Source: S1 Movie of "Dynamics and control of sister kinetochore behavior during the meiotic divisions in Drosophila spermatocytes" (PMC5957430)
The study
The authors use time-lapse imaging of live Drosophila melanogaster spermatocytes in culture to follow chromosomes and kinetochores during meiosis I, interkinesis and meiosis II, in normal and genetically altered cells.

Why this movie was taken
It is part of the basic description of the imaging method, which aims to keep cysts intact. A cyst is a group of up to 16 spermatocytes linked by cytoplasmic bridges; here one was released from a dissected testis into culture medium. No mutation or drug treatment is mentioned for this movie. Cells express Cid/Cenp-A-EGFP (green dots, centromeres) and the histone His2Av-mRFP (magenta, chromatin). Mitochondria can give weak background autofluorescence in the green channel. Single panel; each frame is a maximum intensity projection of 18 planes spaced 1 µm apart, one every 45 s. The printed clock (h:min:s) runs from 0:00:00 to 3:21:00. Scale bar 10 µm. Parts of other cells are visible at the edges.

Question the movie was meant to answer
How do the spermatocytes within one cyst behave over the period of the meiotic divisions, and how does timing compare between cells?

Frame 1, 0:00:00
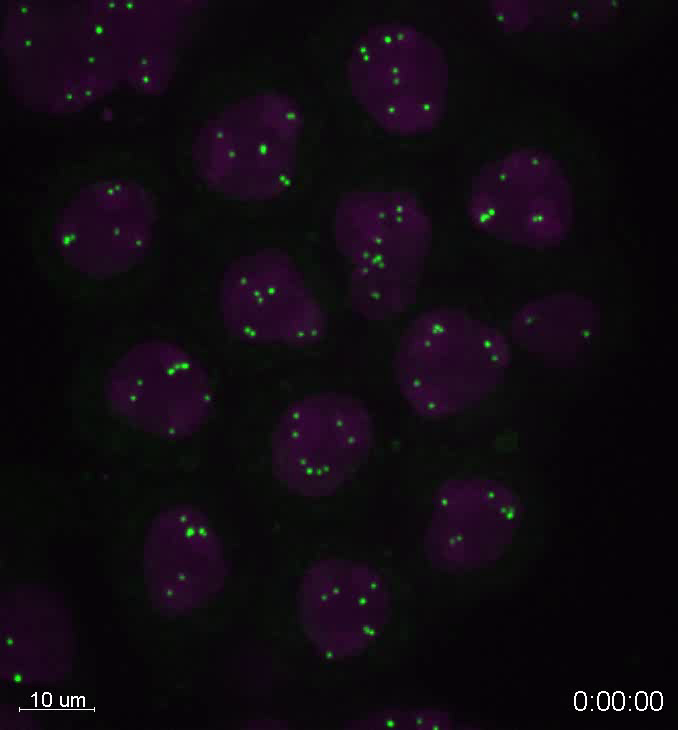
This is a cyst of primary spermatocytes, sister germ cells still joined by cytoplasmic bridges and therefore expected to divide at nearly the same time. Each carries four pairs of homologous chromosomes. In Drosophila males the homologs do not recombine, and other work shows that dedicated conjunction proteins hold each pair together until anaphase I (PMC9767379). Sister kinetochores must act as one unit in meiosis I, so that homologs separate, and then as two in meiosis II, so that sisters separate. Cid-EGFP marks the centromeres on which kinetochores assemble, and His2Av-mRFP marks chromatin, so the movie can compare the timing of both divisions across cells.

The cells are now in late prophase I. Their large nuclei, about 13 µm across, hold dim, decondensed chromatin with smooth borders, so the nuclear envelopes are probably intact. Slightly brighter patches probably correspond to bivalent territories. The best-resolved nuclei show eight centromere spots, one per homolog, so sister centromeres are too close to separate optically. Several spots lie in pairs, possibly homologous centromeres sharing a territory, and others are scattered. A central nucleus with more than eight spots is probably two nuclei overlapping in projection. A smaller, dimmer nucleus at the right edge, with only two spots, is probably a further spermatocyte partly outside the imaged depth. No cell has visibly condensed its chromosomes, so the cyst starts at a roughly uniform stage.

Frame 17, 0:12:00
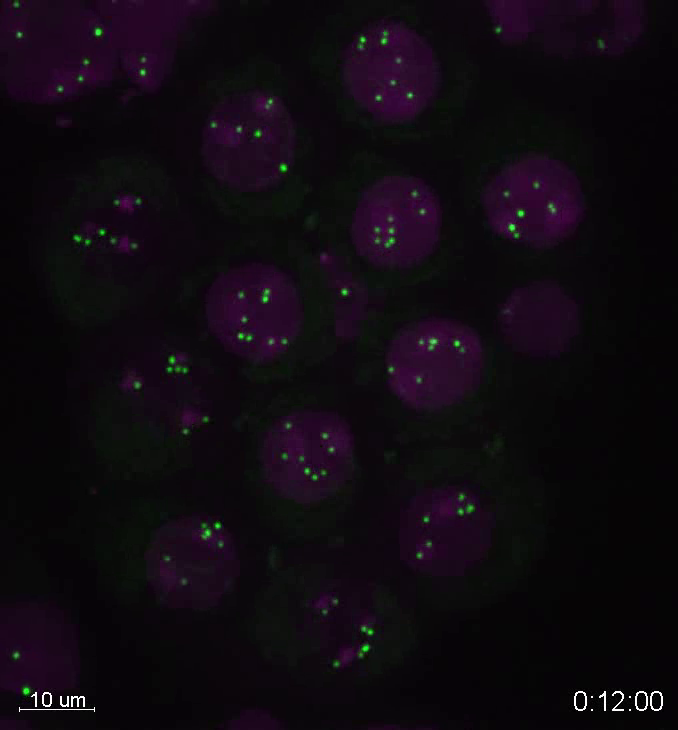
The first cells of the cyst are entering meiosis I, and they do so one after another. The left-hand cell loses its diffuse nuclear His2Av signal by about 0:08, followed by the bottom and middle-left cells by 0:12. Probably the nuclear envelope becomes permeable, letting unincorporated His2Av-mRFP escape, while chromatin compacts into small, separate masses. Cid spots lie beside these masses, often in pairs, as expected for bivalents of conjoined homologs. The masses remain well apart, so the bivalents have not gathered on a metaphase plate.

Most other nuclei still retain diffuse histone but have become rounder. The upper-left, lower-left and lower-right ones are dimming with brighter patches emerging, so they are probably next. The cyst is therefore only roughly synchronous, despite its bridges, with cells offset by minutes.

The crowded central nucleus was indeed two: one round spermatocyte nucleus with about eight centromeres, and a small irregular one with a single prominent Cid spot, possibly a somatic cyst cell.

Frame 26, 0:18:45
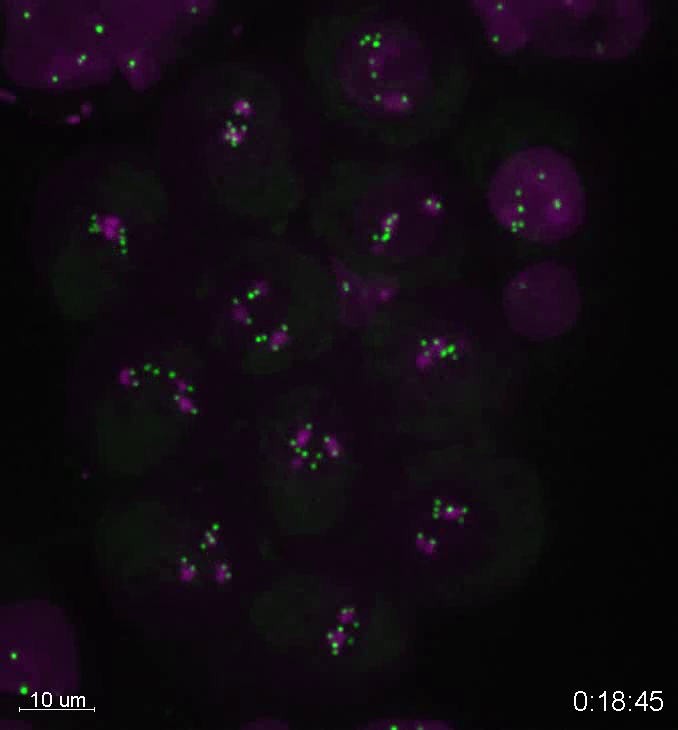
Entry into meiosis I now sweeps through nearly the whole cyst, and the earliest cells have begun to congress their bivalents. The predicted next cells lose diffuse nuclear His2Av by 0:13:30, together with two central ones. Two more follow by about 0:18, and the top cell is fading now. Only the right-hand nucleus and the small, dim one below it keep their diffuse histone, so entry is spread over more than 10 minutes.

In the left cell, separate chromatin masses merge by 0:16:30. Its Cid spots now lie in two groups flanking the chromatin, suggesting that homologous kinetochores face opposite poles, though the spindle is unlabelled. The middle-left cell entered at a similar time but still has scattered bivalents, whereas the later upper-left cell clustered within minutes. Congression therefore does not simply follow entry order; probably microtubule capture and correction of attachments take different times in each cell. Clustering alone does not prove bi-orientation. Cells with resolvable centromeres still show about eight spots, consistent with sister centromeres staying together.

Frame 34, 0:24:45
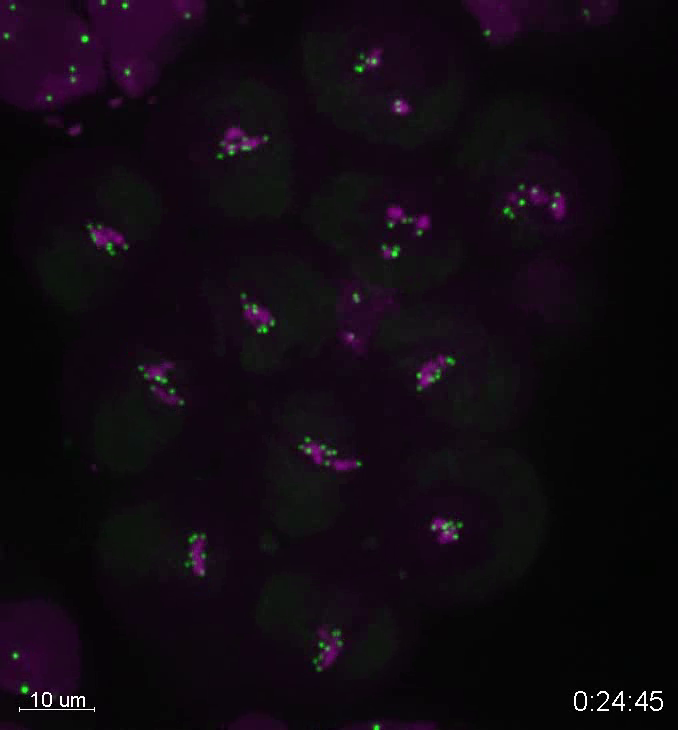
Most spermatocytes are now congressing their bivalents into prometaphase I clusters or plate-like arrays. In the lower-left cell, three separate chromatin masses line up by 0:21 and compact into a short bar. The middle-left laggard gathers its bivalents too, so its delay was temporary. Chromosome movement is not steadily inward: the upper-left cell's bivalents spread again at 0:19:30 before regrouping, and the central cell's separate at 0:21, rejoin by 0:21:45, then form an elongated array. Kinetochores are probably releasing and recapturing microtubules until homologs bi-orient, although rotation in projection may contribute.

The right-hand nucleus loses most of its diffuse His2Av between about 0:20:15 and 0:22:30, so entry in the twelve well-resolved cells spans 13–14 minutes. The small, dim nucleus below it fades last, at about 0:24. The top and upper-central cells still have separated bivalents, and the right cell has only just formed its own. No cell has begun anaphase I.

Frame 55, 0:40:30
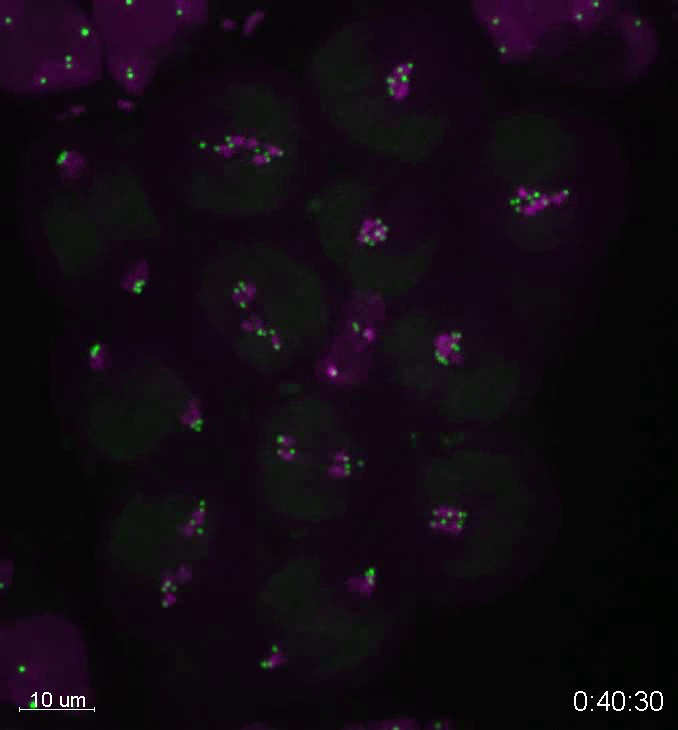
Anaphase I has begun: seven of the twelve resolved spermatocytes are now separating homologs. The last bivalent arrays gathered by about 0:33, the right-hand cell last. The left cell splits first, shortly after 0:35:15. Its two chromatin sets are already about 13 µm apart at 0:37:30 and 18 µm apart now, so the initial separation is fast and then slows. The middle-left and bottom cells follow, then the lower-left, central, centre-left and upper-left cells. The three earliest entrants lead, and each of the seven splits about 27–28 minutes after losing its diffuse histone, middle-left included despite its slow congression. This looks more like a shared schedule than a wait for the last attachment; other work describes the spindle checkpoint in spermatocytes as not stringent (PMC8870657). Separase then probably releases homolog conjunction, as shown elsewhere (PMC7529252).

Before splitting, the centre-left cell's centromeres lie in two facing rows, which supports bi-orientation. Cid spots then lead the chromatin poleward, with about four per set where resolvable, as expected if sister kinetochores move as one unit. The top, right, upper-central, right-central and lower-right cells remain in prometaphase or metaphase. The small faded nucleus never showed condensed chromosomes, so its identity as a spermatocyte remains unconfirmed.

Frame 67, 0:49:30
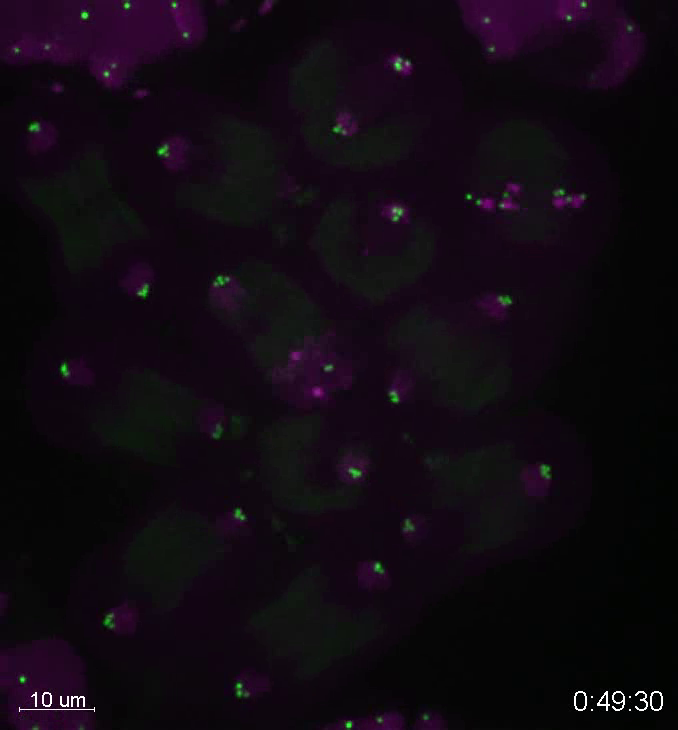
The cyst completes its entry into anaphase I while the early dividers move into telophase I. The lower-right cell separates homologs by 0:42, right-central by 0:43:30, upper-central and top between 0:45 and 0:48, and the right cell only by 0:49:30, with Cid spots leading one trailing chromatin set. Anaphase onsets span about 13 minutes, matching the 13–14 minute spread of entry in these cells. Every one of the twelve takes roughly 27–29 minutes from histone loss to anaphase, so nearly all the asynchrony of this division is inherited from entry rather than added during congression.

In the left cell, chromatin sets drift from 18 to about 23 µm apart, probably through spindle and cell elongation. Early sets become rounder and dimmer, suggesting decondensation, with centromeres clustered poleward. The left cell's autofluorescence, probably mitochondrial, narrows midway between its sets, consistent with cytokinesis, though no membrane is labelled. Several partner sets fade, most likely by leaving the imaged depth on tilted spindles. The irregular central nucleus stays uncondensed, supporting a somatic identity.

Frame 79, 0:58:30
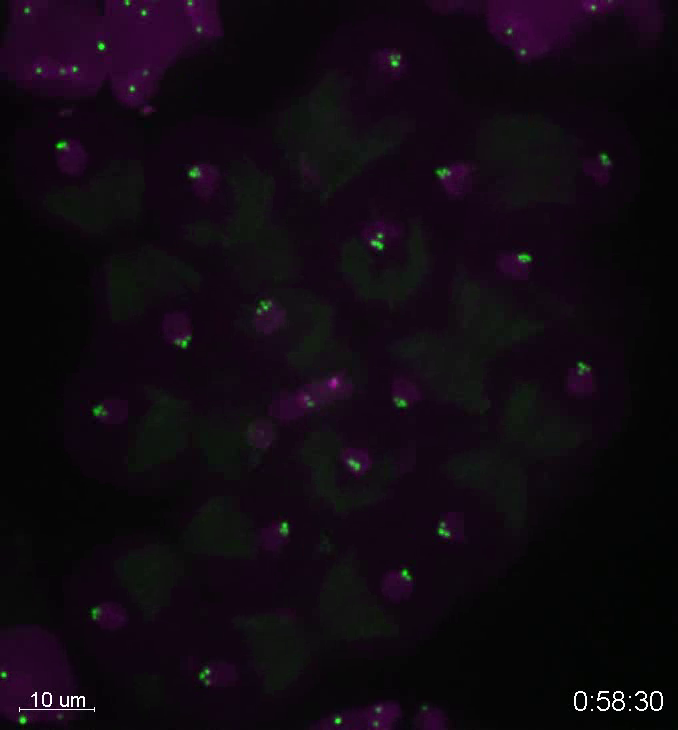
The cyst is finishing meiosis I: the last cell completes homolog separation while earlier ones divide their cytoplasm. In the right cell, a chromosome set strung out behind its leading Cid spot gathers into one mass by 0:52:30, so no chromosome is left behind. Its sets separate from about 9 to 15 µm by then, but reach only 19 µm by 0:58:30, repeating the fast-then-slow pattern.

Elsewhere, autofluorescence (probably mitochondria, aligned along the spindle) pinches into an hourglass and parts into two wedges, as expected if a contractile ring bisects the cell. The left cell's halves are apart by about 0:55:30, with the lower-left and bottom cells close by; the right-central cell is still constricting and the right cell's mass is unpinched. Cytokinesis thus roughly follows anaphase order.

Chromatin now forms smooth, round masses about 4 µm wide, probably reforming nuclei. Centromeres remain clustered on their poleward side, without resolved sister separation. The somatic-looking nucleus elongates, perhaps squeezed between germ cells.

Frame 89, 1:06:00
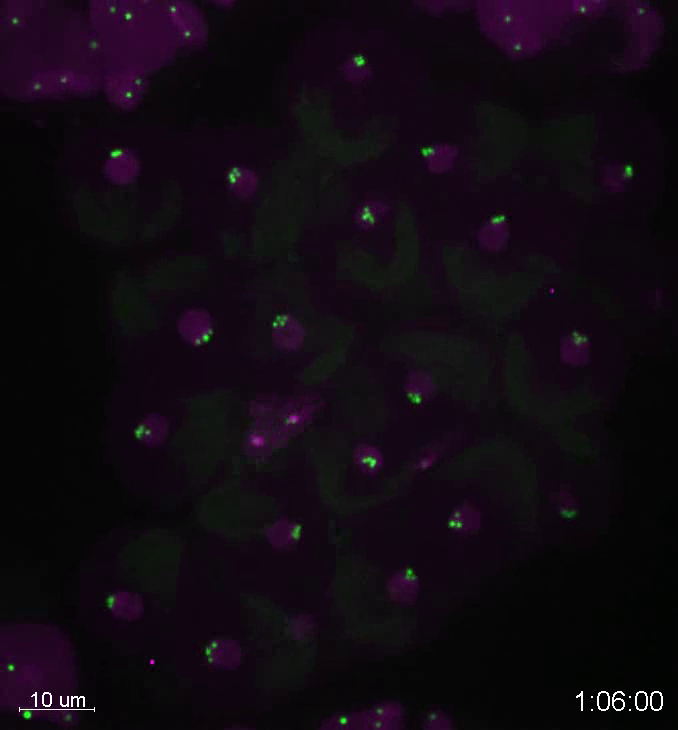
The cyst is moving into interkinesis, the short interval between the divisions, while its last cell is still pinching its cytoplasm. In the right cell, the autofluorescent mass (probably mitochondria) narrows from about 1:02 to a thin-waisted hourglass by 1:06:00, not yet parted, while its chromatin sets move from about 19 to 23 µm apart. In the left cell, the earliest divider, the daughter nuclei instead draw closer, from about 27 to 23 µm, probably because the spindle has disassembled and the daughters are rounding up. Wedges elsewhere spread into crescents facing the nuclei.

The left cell's nuclei also lead in growing rounder and slightly larger, with stronger, even His2Av signal, which suggests resealed envelopes importing histone. Centromeres stay clustered on the nuclear rim, with up to four spots, so sisters remain unresolved and meiosis II has not begun.

A daughter nucleus at the lower-right edge probably drifts into the imaged depth. A second thin, irregular nucleus appears centrally, perhaps the other somatic cyst cell, since cysts normally have two.

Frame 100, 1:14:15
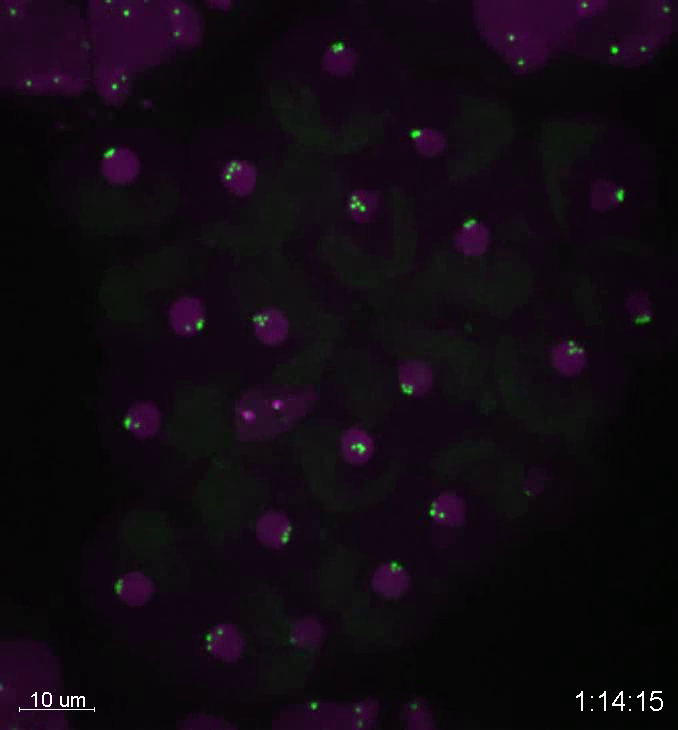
The cyst is now broadly in interkinesis, as the nuclei that lagged at 1:06:00 catch up with the left cell. Across the cyst, daughter nuclei become rounder, brighter and more evenly filled with His2Av, many growing from roughly 4 to 4.5–5 µm. The change is gradual, as expected if resealed envelopes import histone while chromatin loosens. The right cell, last to divide, parts its autofluorescent wedges only at about 1:08 and still has the smaller, oval, less evenly filled nuclei, so the original asynchrony persists.

Centromeres stay clustered on one side of each nucleus, with about four spots where resolvable. The anaphase arrangement is therefore retained and sister centromeres remain unresolved; no chromosomes are recondensing for meiosis II. The left cell's daughters draw slightly closer, to about 22 µm, while the probably mitochondrial crescents and wedges soften and spread, consistent with continued spindle disassembly.

One daughter nucleus enters the imaged depth at the right edge, small and dim like those of the right cell. It lies near the place of the small spermatocyte that faded at about 0:24, so it is possibly one of its daughters. A lower-right nucleus fades out. The thin central nucleus is gone by 1:07:30, so its identity as a second cyst cell remains unsupported.

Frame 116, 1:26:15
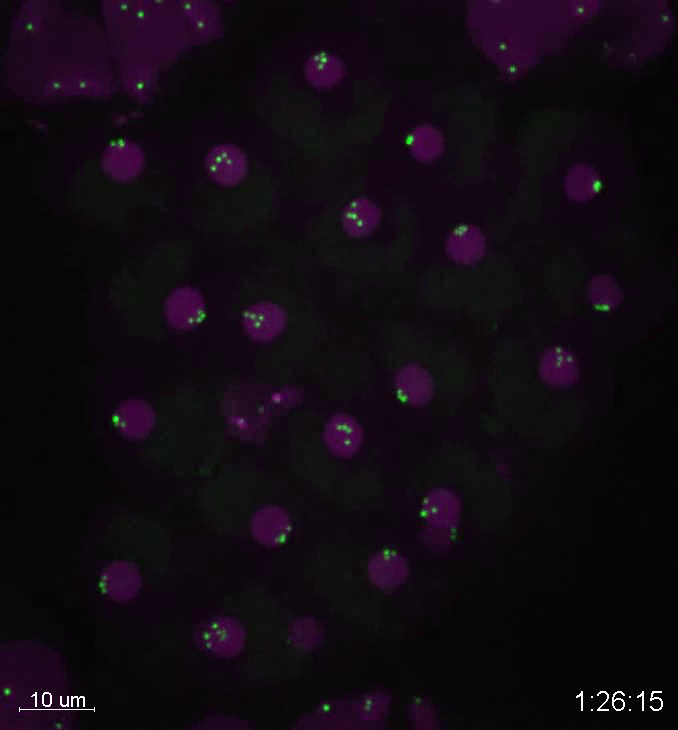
The spermatocytes remain in interkinesis, and their daughter nuclei keep enlarging gradually, from an average of about 4.4 to 5.1 µm across. His2Av stays smooth and fills each nucleus evenly, which fits continued nuclear import and chromatin loosening, with no recondensation for meiosis II. The right cell's daughters, previously small and oval, have now rounded up and move from about 25 to 21 µm apart. They repeat the left cell's earlier approach, while the left pair barely moves, so the late divider is following the same sequence.

In several nuclei the centromeres spread into more open groups, probably as the nuclei expand, but they keep to their original side. Most well-resolved groups still show four Cid spots, so sister separation is not evident. The probably mitochondrial crescents become more diffuse.

The somatic-looking nucleus dims and tapers, and its two bright chromatin foci move from about 4 to 6 µm apart; germ cells may be squeezing it, or part may be leaving the imaged depth.

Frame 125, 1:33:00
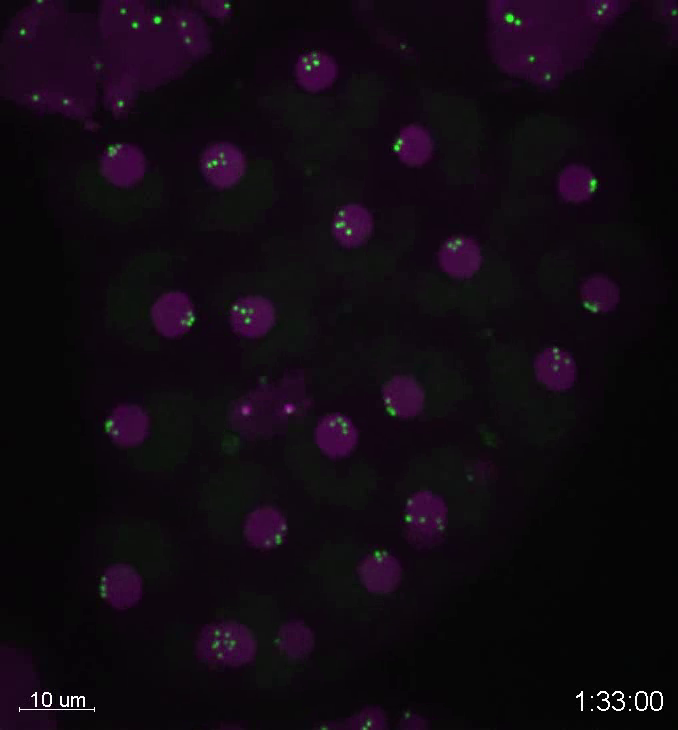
The cyst stays in interkinesis, so this is a sustained gap between the divisions rather than a brief pause. Nuclei remain smooth and evenly filled with His2Av and keep swelling at the same slow pace, from an average of about 5.1 to 5.4 µm in under seven minutes. That fits continued import; chromatin has not begun recondensing. The right cell's daughters stop approaching, holding at about 22 µm, as the left pair did earlier. Their centromeres are still among the most tightly clustered, while most well-resolved nuclei show four spots, with sisters unresolved.

The bottom nucleus now shows about eight Cid spots, but its outline also widens. Two overlapping nuclei with four centromeres each is therefore likelier than early sister separation. The lower-right pair also overlaps more.

The somatic-looking nucleus reorients and broadens again, and its foci move from 6 to 4 and back to 6 µm apart. This weakens my earlier suggestion of progressive squeezing; tilting, or two overlapping nuclei shifting, fits better.

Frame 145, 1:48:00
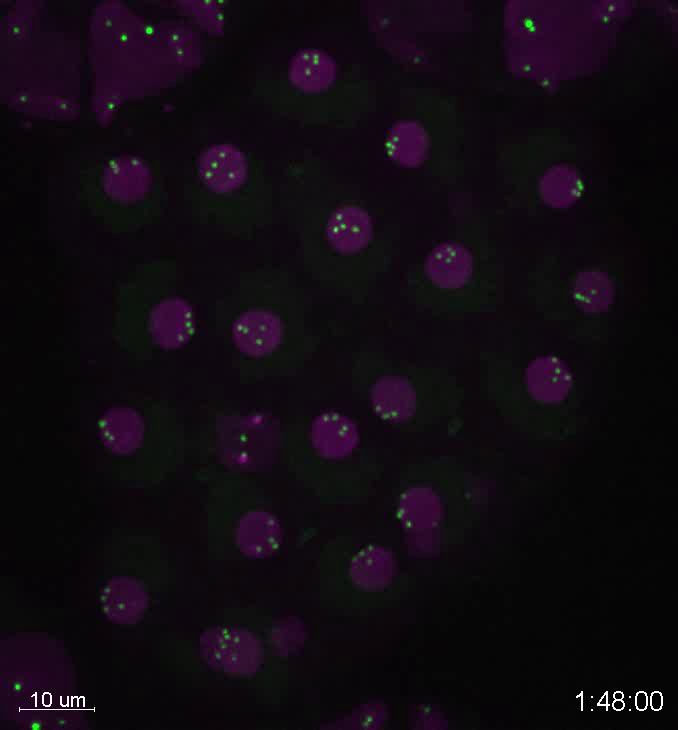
The spermatocytes are still in interkinesis, and their daughter nuclei have kept swelling, to an average of about 6 µm, though a little more slowly. His2Av stays smooth and even, which fits continued import and loosened chromatin, and no nucleus is recondensing.

The centromeres move further apart within their shared side of the nucleus, so four Cid spots are now clear in many nuclei. Even the tightest clusters, in the late-dividing cell's upper-central and right-hand daughters, open into short arcs. Homolog sets therefore keep their anaphase polarity while losing the tight anaphase clustering, and sisters remain unresolved. The bottom eight-spot nucleus is still broad, again favouring overlap.

The probably mitochondrial autofluorescence now surrounds many nuclei as a rounder haze, so organelles seem to be redistributing through rounded secondary spermatocytes. The somatic-looking nucleus repeatedly reorients, its foci converging and parting again, which supports tilting. The large nuclei at the edges of the field, probably of other cysts, remain in prophase I, so meiotic timing appears coordinated within cysts, not between them.

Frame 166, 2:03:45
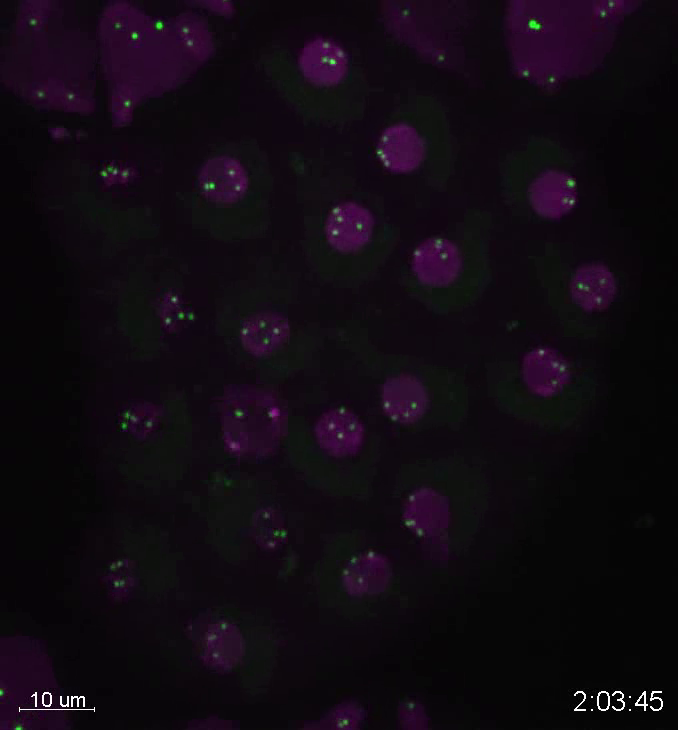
The cyst is leaving interkinesis: secondary spermatocytes on its left side are entering meiosis II, one after another. The upper-left nucleus loses its smooth His2Av haze first, around 1:55–1:59, then middle-left by 2:01:30, and the left, lower-left and lower-central nuclei by 2:03:45. The first two are the daughters of the left cell, which led meiosis I. Each nucleus fades within several minutes, far faster than the long swelling, leaving small chromatin masses beside the Cid spots. Probably Cdk1–cyclin activity rises again, making the envelope permeable as chromosomes recondense. The centre-left and bottom nuclei are dimming and turning patchy, so are probably next.

The right-hand nuclei remain smooth, so the left-first bias of meiosis I persists. In the upper-left cell, chromatin already forms a short bar lined by centromeres, possibly early congression. Most entering cells still show about four spots; the few close doublets could be sisters beginning to resolve or neighbouring chromosomes. The bottom nucleus, now narrower with fewer spots, supports the overlap explanation. The somatic-looking nucleus broadens but stays uncondensed.

